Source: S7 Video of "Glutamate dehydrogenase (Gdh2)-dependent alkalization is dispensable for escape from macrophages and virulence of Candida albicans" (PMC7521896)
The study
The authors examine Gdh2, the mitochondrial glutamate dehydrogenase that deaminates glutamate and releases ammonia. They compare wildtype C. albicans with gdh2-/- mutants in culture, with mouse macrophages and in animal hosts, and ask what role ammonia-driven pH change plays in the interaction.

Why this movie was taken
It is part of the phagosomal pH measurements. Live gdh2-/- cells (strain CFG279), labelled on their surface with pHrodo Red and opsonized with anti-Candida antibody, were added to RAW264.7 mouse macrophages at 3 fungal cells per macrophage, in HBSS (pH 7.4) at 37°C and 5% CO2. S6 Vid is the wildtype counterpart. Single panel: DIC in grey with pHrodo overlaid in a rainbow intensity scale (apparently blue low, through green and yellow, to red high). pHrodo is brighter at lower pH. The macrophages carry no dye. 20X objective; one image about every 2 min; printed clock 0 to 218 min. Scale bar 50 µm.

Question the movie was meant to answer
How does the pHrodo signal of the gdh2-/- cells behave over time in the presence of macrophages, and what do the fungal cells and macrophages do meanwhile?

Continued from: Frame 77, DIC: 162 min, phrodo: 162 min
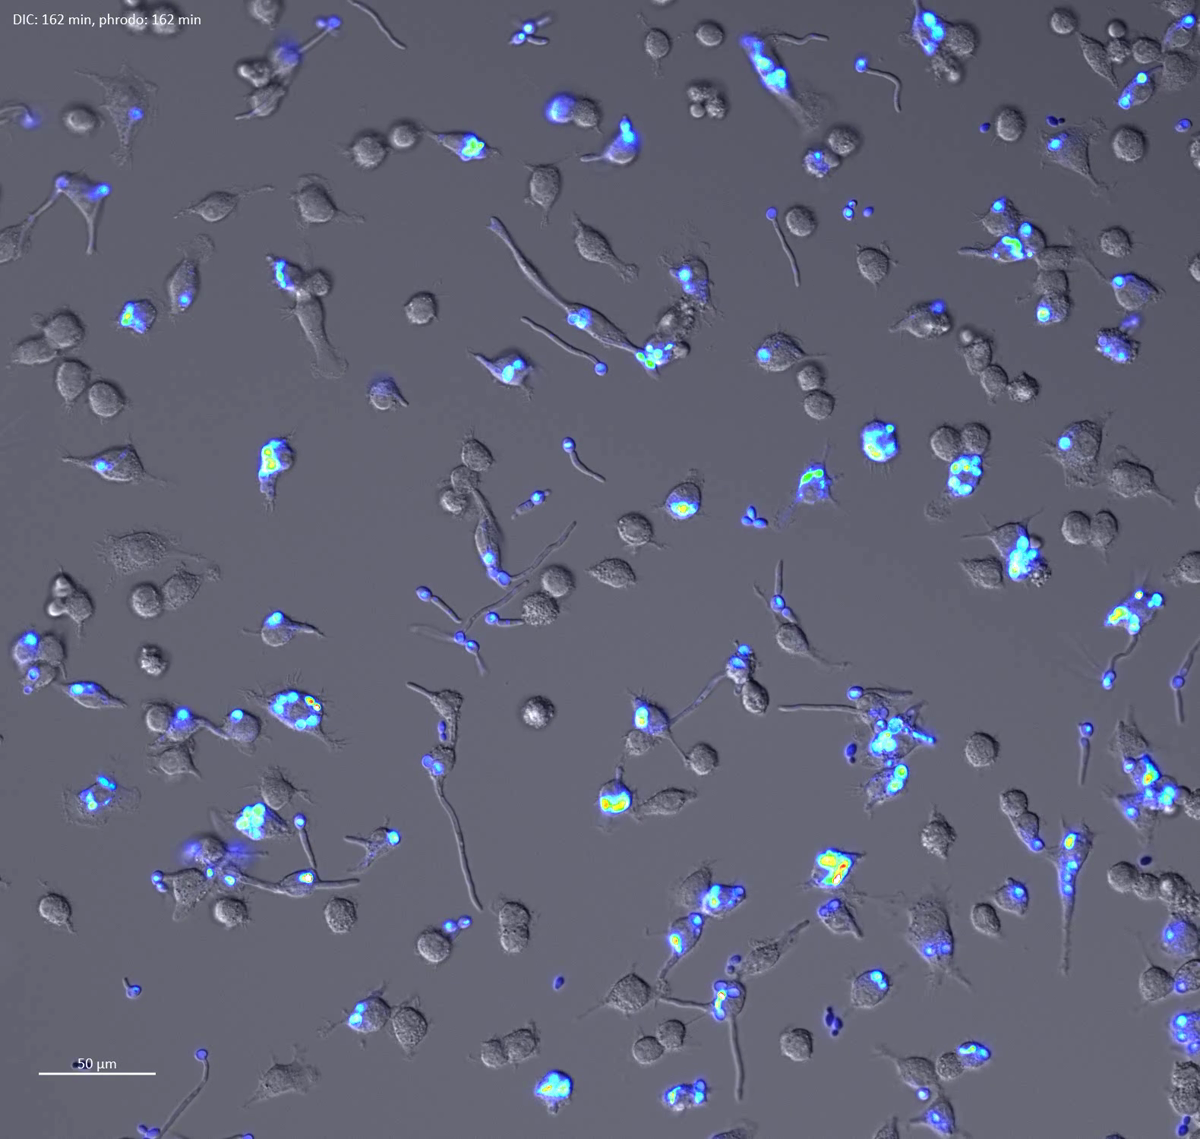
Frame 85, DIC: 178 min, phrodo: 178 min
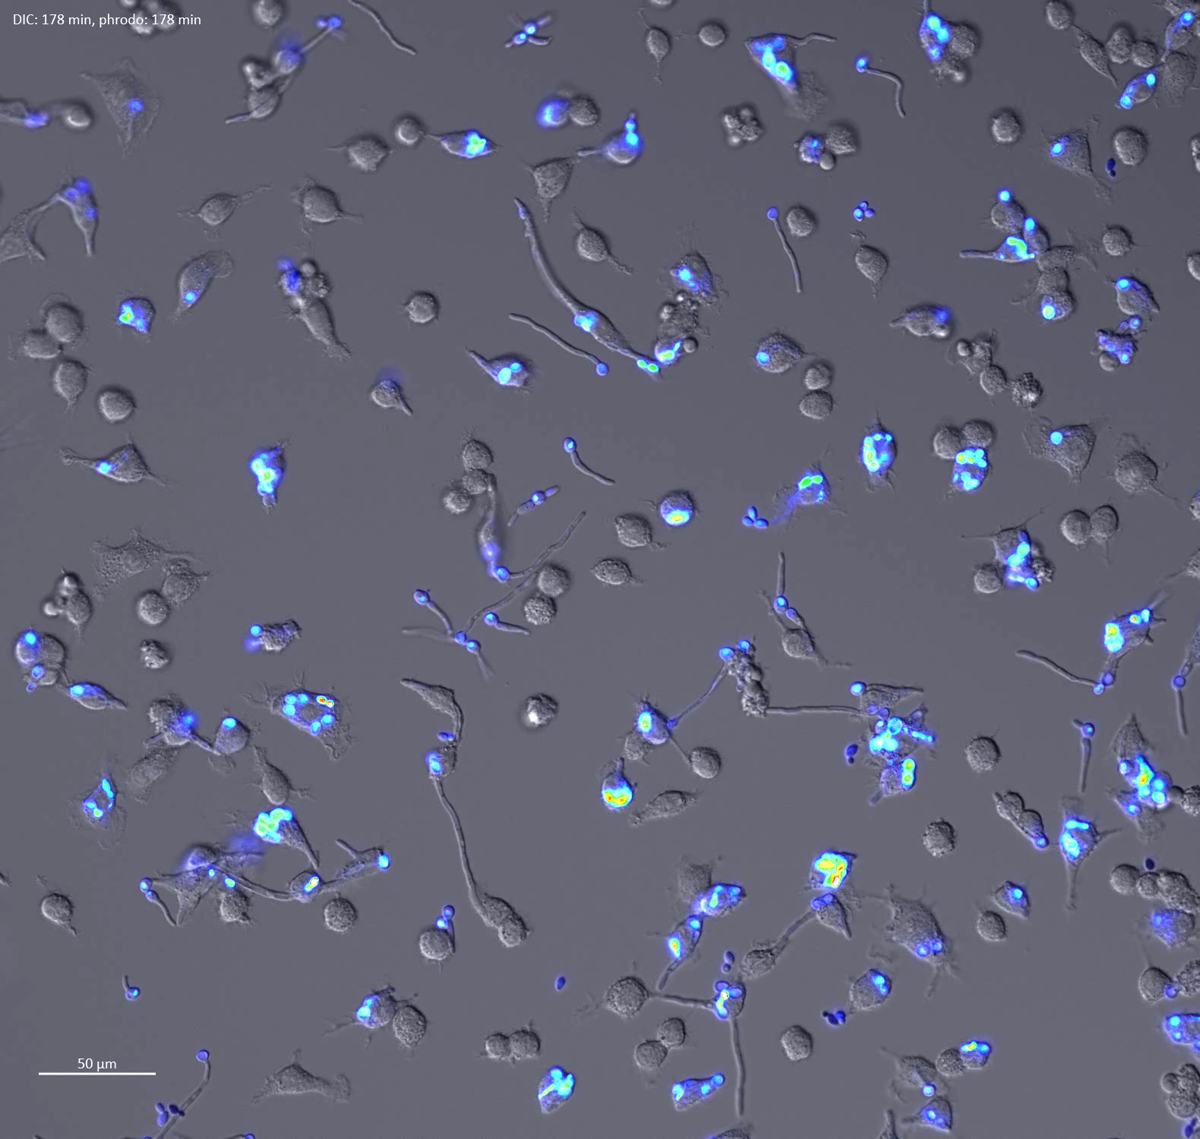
The *gdh2-/-* filaments have grown far enough to meet new macrophages, with different outcomes. The long isolated filament's free tip reaches a pair of undyed macrophages by about 170 min, and they now cover it while the middle stays exposed. The filament projecting from the bright cluster touches the lower of two macrophages at about 172-174 min. That pair was already damaged: the upper cell is the spindle-shaped one that collapsed earlier, whose own hypha now extends to another macrophage, and the lower one was already rough. The contact therefore did not start their injury, although the lower cell blebs more by 178 min.

A loaded macrophage at left turns ragged by 174 min and its two bright yeasts shift to its edge, one out of focus, so its more diffuse signal is not evidence of fungal alkalinization. By contrast, the spindle-shaped macrophage at lower right contracts by 168 min and then re-extends a tail, still bright, so its collapse was reversible.

The tube-like macrophage bends as the hypha inside its sheath curves; the tip gains only about 3-4 µm in 16 min, slower than free filaments. A stiff, blunt hypha also projects from the loaded macrophage beside the filament-rich clump near the bottom, whose yeast is among the brightest. The heavily loaded macrophages stay bright.

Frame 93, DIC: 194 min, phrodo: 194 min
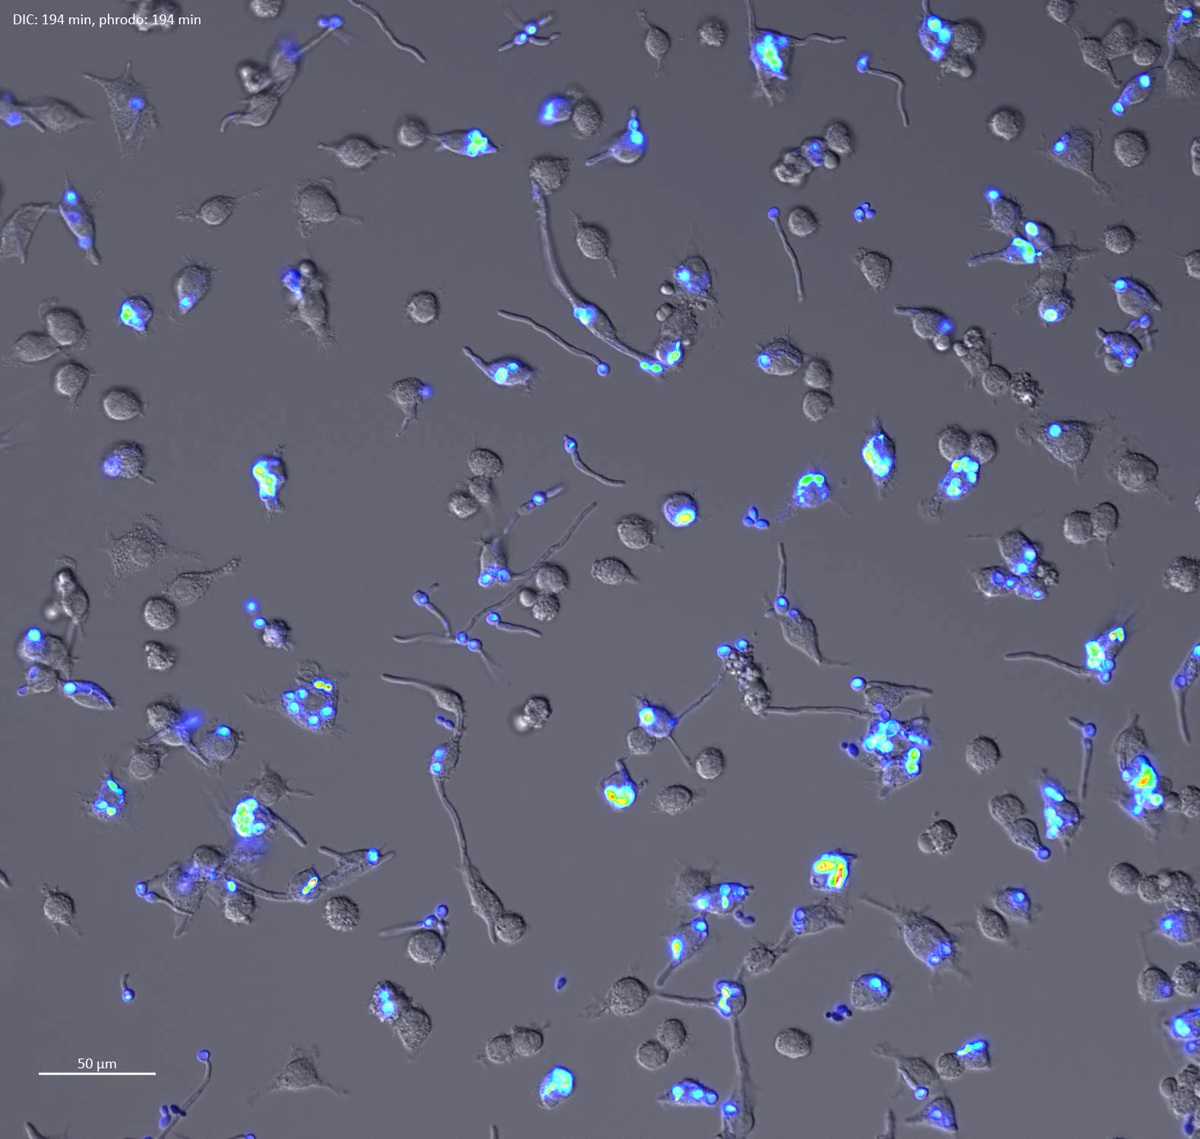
Macrophages are pulling fungi close or rearranging around them, while the *gdh2-/-* filaments keep growing. A free filament below the tube-like macrophage gains about 5 µm in 16 min. The long isolated filament's upper tip extends as a thin projection well beyond its macrophages, so that arm has kept growing beneath them, and a macrophage at its other end stretches back along it; the middle remains exposed. The tube-like macrophage's tip swings to touch another macrophage by about 192 min but gains only 1-2 µm, so the sheathed hypha is growing much more slowly than free ones, perhaps because the macrophage restrains or starves it.

The two rough macrophages touched by the cluster's filament stay granular and blebbed, which favours lasting injury that began before that contact. The granular, loaded macrophage at upper right now has several straight filaments projecting from it, so hyphae may have injured it. However, undyed macrophages without visible cargo also bleb, so a fungal cause is not general.

One ragged macrophage at left rounds up by 184 min, leaving two yeasts outside its outline. They remain bright, perhaps still wrapped in an acidic membrane remnant, so signal alone does not prove residence in a living cell.

The most heavily loaded macrophages remain bright, with no general pHrodo loss suggesting neutralization.

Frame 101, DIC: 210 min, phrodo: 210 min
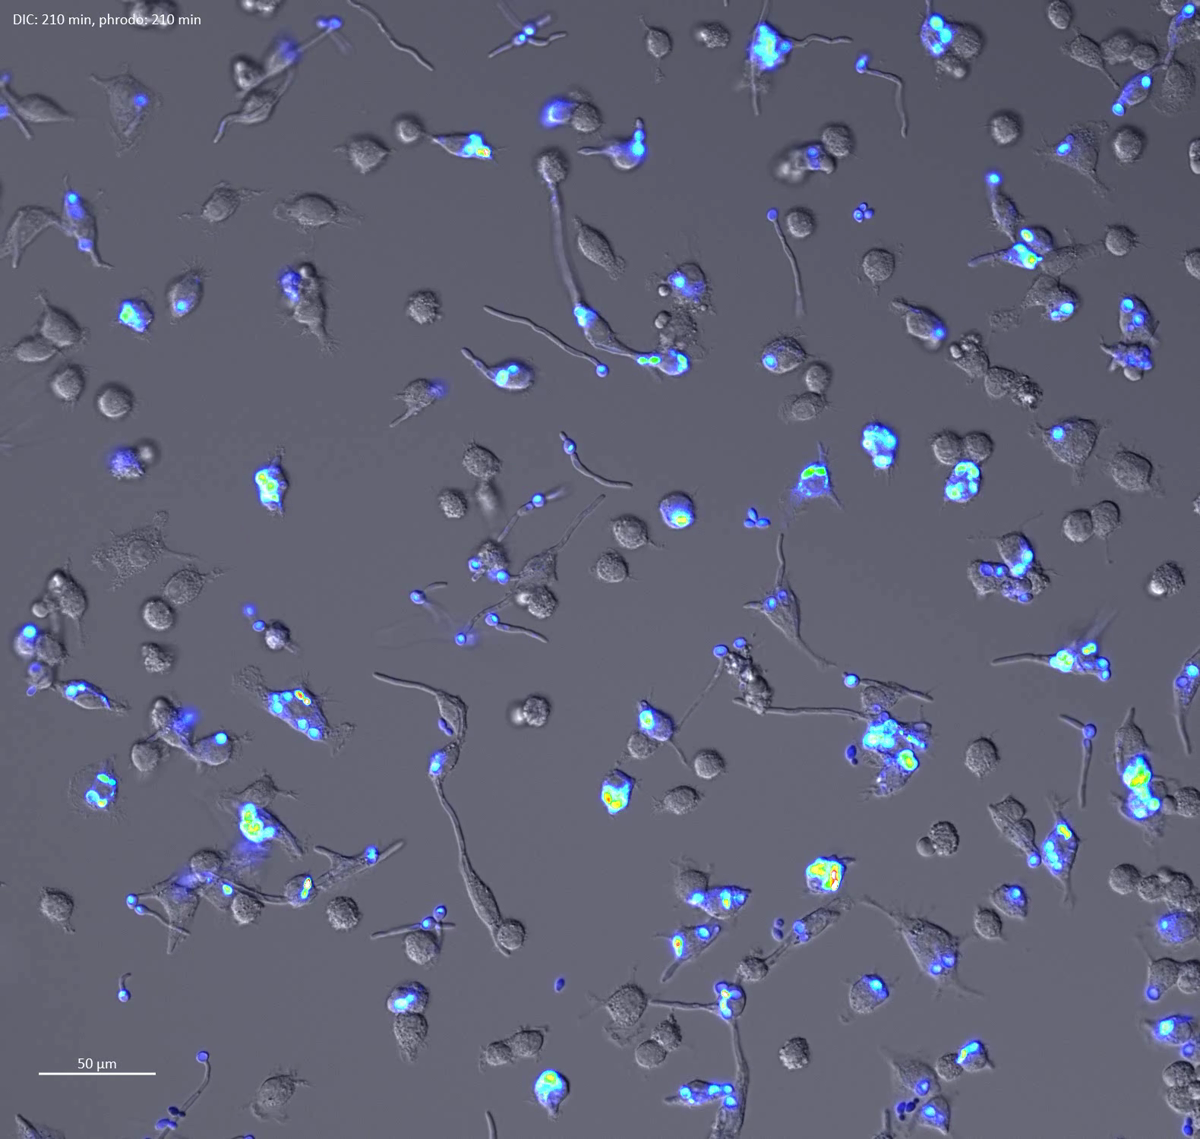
The *gdh2-/-* fungi and the macrophages are both still active after 3.5 h. The free filament below the tube-like macrophage gains another 6 µm, and its unslowed pace suggests that tip growth is not yet short of fuel without Gdh2. The cluster's filament, whose tip had been hidden at the lower rough macrophage, emerges on that cell's far side by about 206 min. It has grown through or underneath the cell; this view cannot tell which.

The two bright yeasts left outside the ragged macrophage at left now dim, most clearly from about 194 to 198 min and with one of them still sharply focused. That fits exposure to neutral buffer after leaving an acidic compartment, and it is the opposite of what yeasts in intact macrophages do.

Macrophages remodel around their targets. An undyed one in the filament-rich clump near the centre spreads along a hypha, and the spindle-shaped macrophage holding a filamented cell broadens around its mother end while the arm stays exposed. A loaded macrophage at lower right that looked compact re-spreads with a bright patch by about 204-210 min. Another loaded cell rounds up and becomes lumpy, yet stays bright.

The brightest loads persist, so acidification is broadly sustained; whether that depends on losing Gdh2 needs the wildtype comparison.

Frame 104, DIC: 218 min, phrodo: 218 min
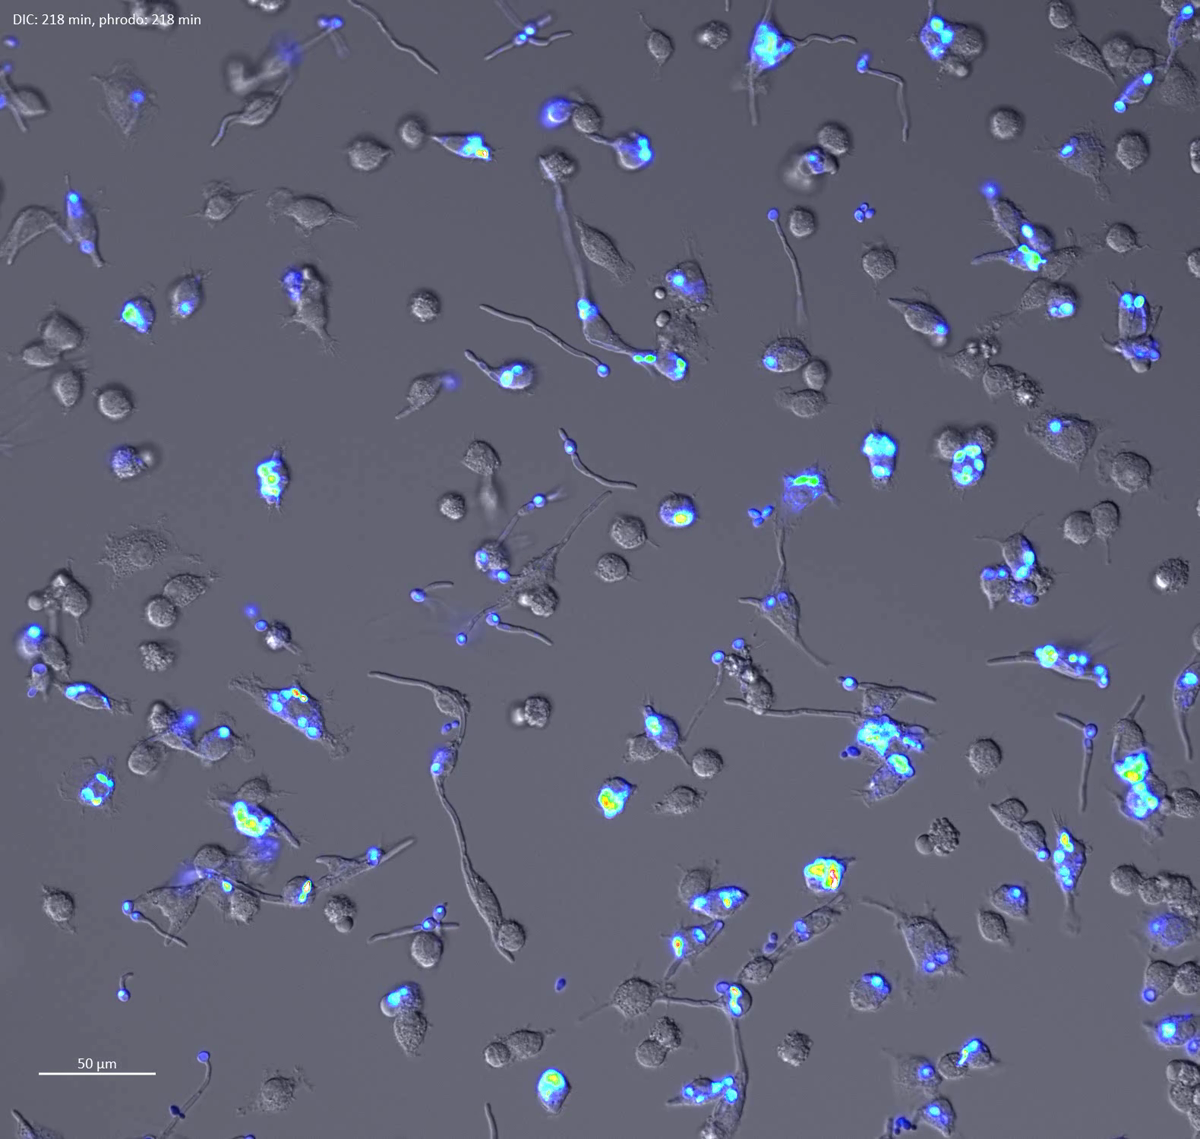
The encounter ends with *gdh2-/-* hyphae still growing and macrophages still handling them. The free filament below the tube-like macrophage gains about 2 µm in 8 min and the long filament's upper tip a similar amount. The cluster's filament now projects about 10 µm beyond the rough macrophage it passed through or beneath. The tube-like macrophage remains a living-looking sheath around its captured hypha, which ends about 65 µm from the mother cells, inside or against a neighbouring rounded macrophage.

Macrophages keep reshaping around their cargo. One near the top compacts around yeasts that had protruded from it, and a bright macrophage right of centre flattens toward another macrophage's projecting filament and a dim yeast trio. The trio stays dim, as expected for contact without enclosure. At lower right, a loaded macrophage narrows and extends a tail, remaining bright. The rough pair does not recover, favouring lasting injury, and the yeasts outside the ragged macrophage at left stay dim.

The most heavily loaded macrophages stay bright to the end. Over 218 min, many mutant-containing phagosomes probably acidified and stayed acidic, while filamentation proceeded without Gdh2 both outside macrophages and from fungi inside bright, loaded ones. Ammonia's contribution still requires the wildtype comparison.

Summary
RAW264.7 macrophages engulf antibody-coated *gdh2-/-* cells, probably through Fc receptors. V-ATPase proton pumping and lysosome fusion then probably acidify the phagosomes and brighten pHrodo. At 0 min all fungi are yeasts, mostly free and weak, though some uptake has probably begun. Yeasts brighten within minutes of capture: a dark pair swallowed at about 130 min climbs to a plateau by about 144 min. The area of bright pHrodo roughly doubles by 56 min, triples by about 150 min and then holds to 218 min.

Free fungi germinate from about 24-28 min. One filament grows at about 0.4 µm/min, from about 16 µm at 60 min to 34 µm at 104 min, and reaches new macrophages by about 170 min. From about 64 min macrophages also take germinated cells. Short ones can disappear from view; long ones stay partly exposed or are sheathed, as in the tube-like macrophage, whose captured hypha lengthens from about 29 µm (84 min) to 65 µm (218 min), slowing after about 162 min. From about 130 min hyphae also emerge from loaded macrophages whose yeasts stay bright. Some macrophages collapse or bleb, including undyed ones; others re-spread.

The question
The movie answers it largely. The pHrodo signal of *gdh2-/-* cells rises as macrophages load and does not fall by 218 min, while unswallowed yeasts stay weak. This fits sustained phagosomal acidification. Dimming is local: two yeasts left outside a dying macrophage lose signal from about 194 to 198 min, as expected on return to neutral buffer. Hyphae form both outside macrophages and from fungi in bright, loaded ones, so filamentation needs neither Gdh2 nor visible neutralization.

In S6 Vid the wildtype signal likewise rises more than threefold and persists to 218 min, so these movies show no sign that Gdh2 raises phagosomal pH; display scaling and loading may differ between them. Others found that phagosomal ammonia is too little and too leaky to raise pH, that hyphae start in acidic phagosomes, and that later alkalinization follows membrane rupture (PMC6134096).

Absolute pH is not shown, because crowding, focus and uneven labelling alter brightness. Whether a hypha pierces a macrophage or passes beneath it is unresolved.

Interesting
1. The darkest yeasts largely stay ungerminated and outside macrophages (60, 104 and 218 min), yet one dark pair lights up fully once swallowed (128-144 min). They therefore can carry ample dye, and are probably poorly coated, dead or quiescent. The brightening is clear, the reason they escape is a guess. Viability dye plus fluorescent anti-IgG would separate these.

2. Macrophages are very uneven eaters: some accumulate many yeasts while adjacent ones stay empty for 218 min. This could reflect cell state or Fc receptor level, or chance contact. The difference is clear; the cause is a guess. Fc receptor staining and tracked contacts per cell would test it.

3. Hyphae held by macrophages have different fates. A spindle-shaped macrophage collapses at 136-138 min and leaves its hypha protruding, whereas the tube-like one stretches along its hypha for more than 2 h and survives, while that hypha slows to about half the free pace. The macrophage may restrain or starve it. The collapse and slowing are fairly sure, the causes are not. Actin and membrane-integrity reporters with a cytoplasmic fungal reporter would test this.

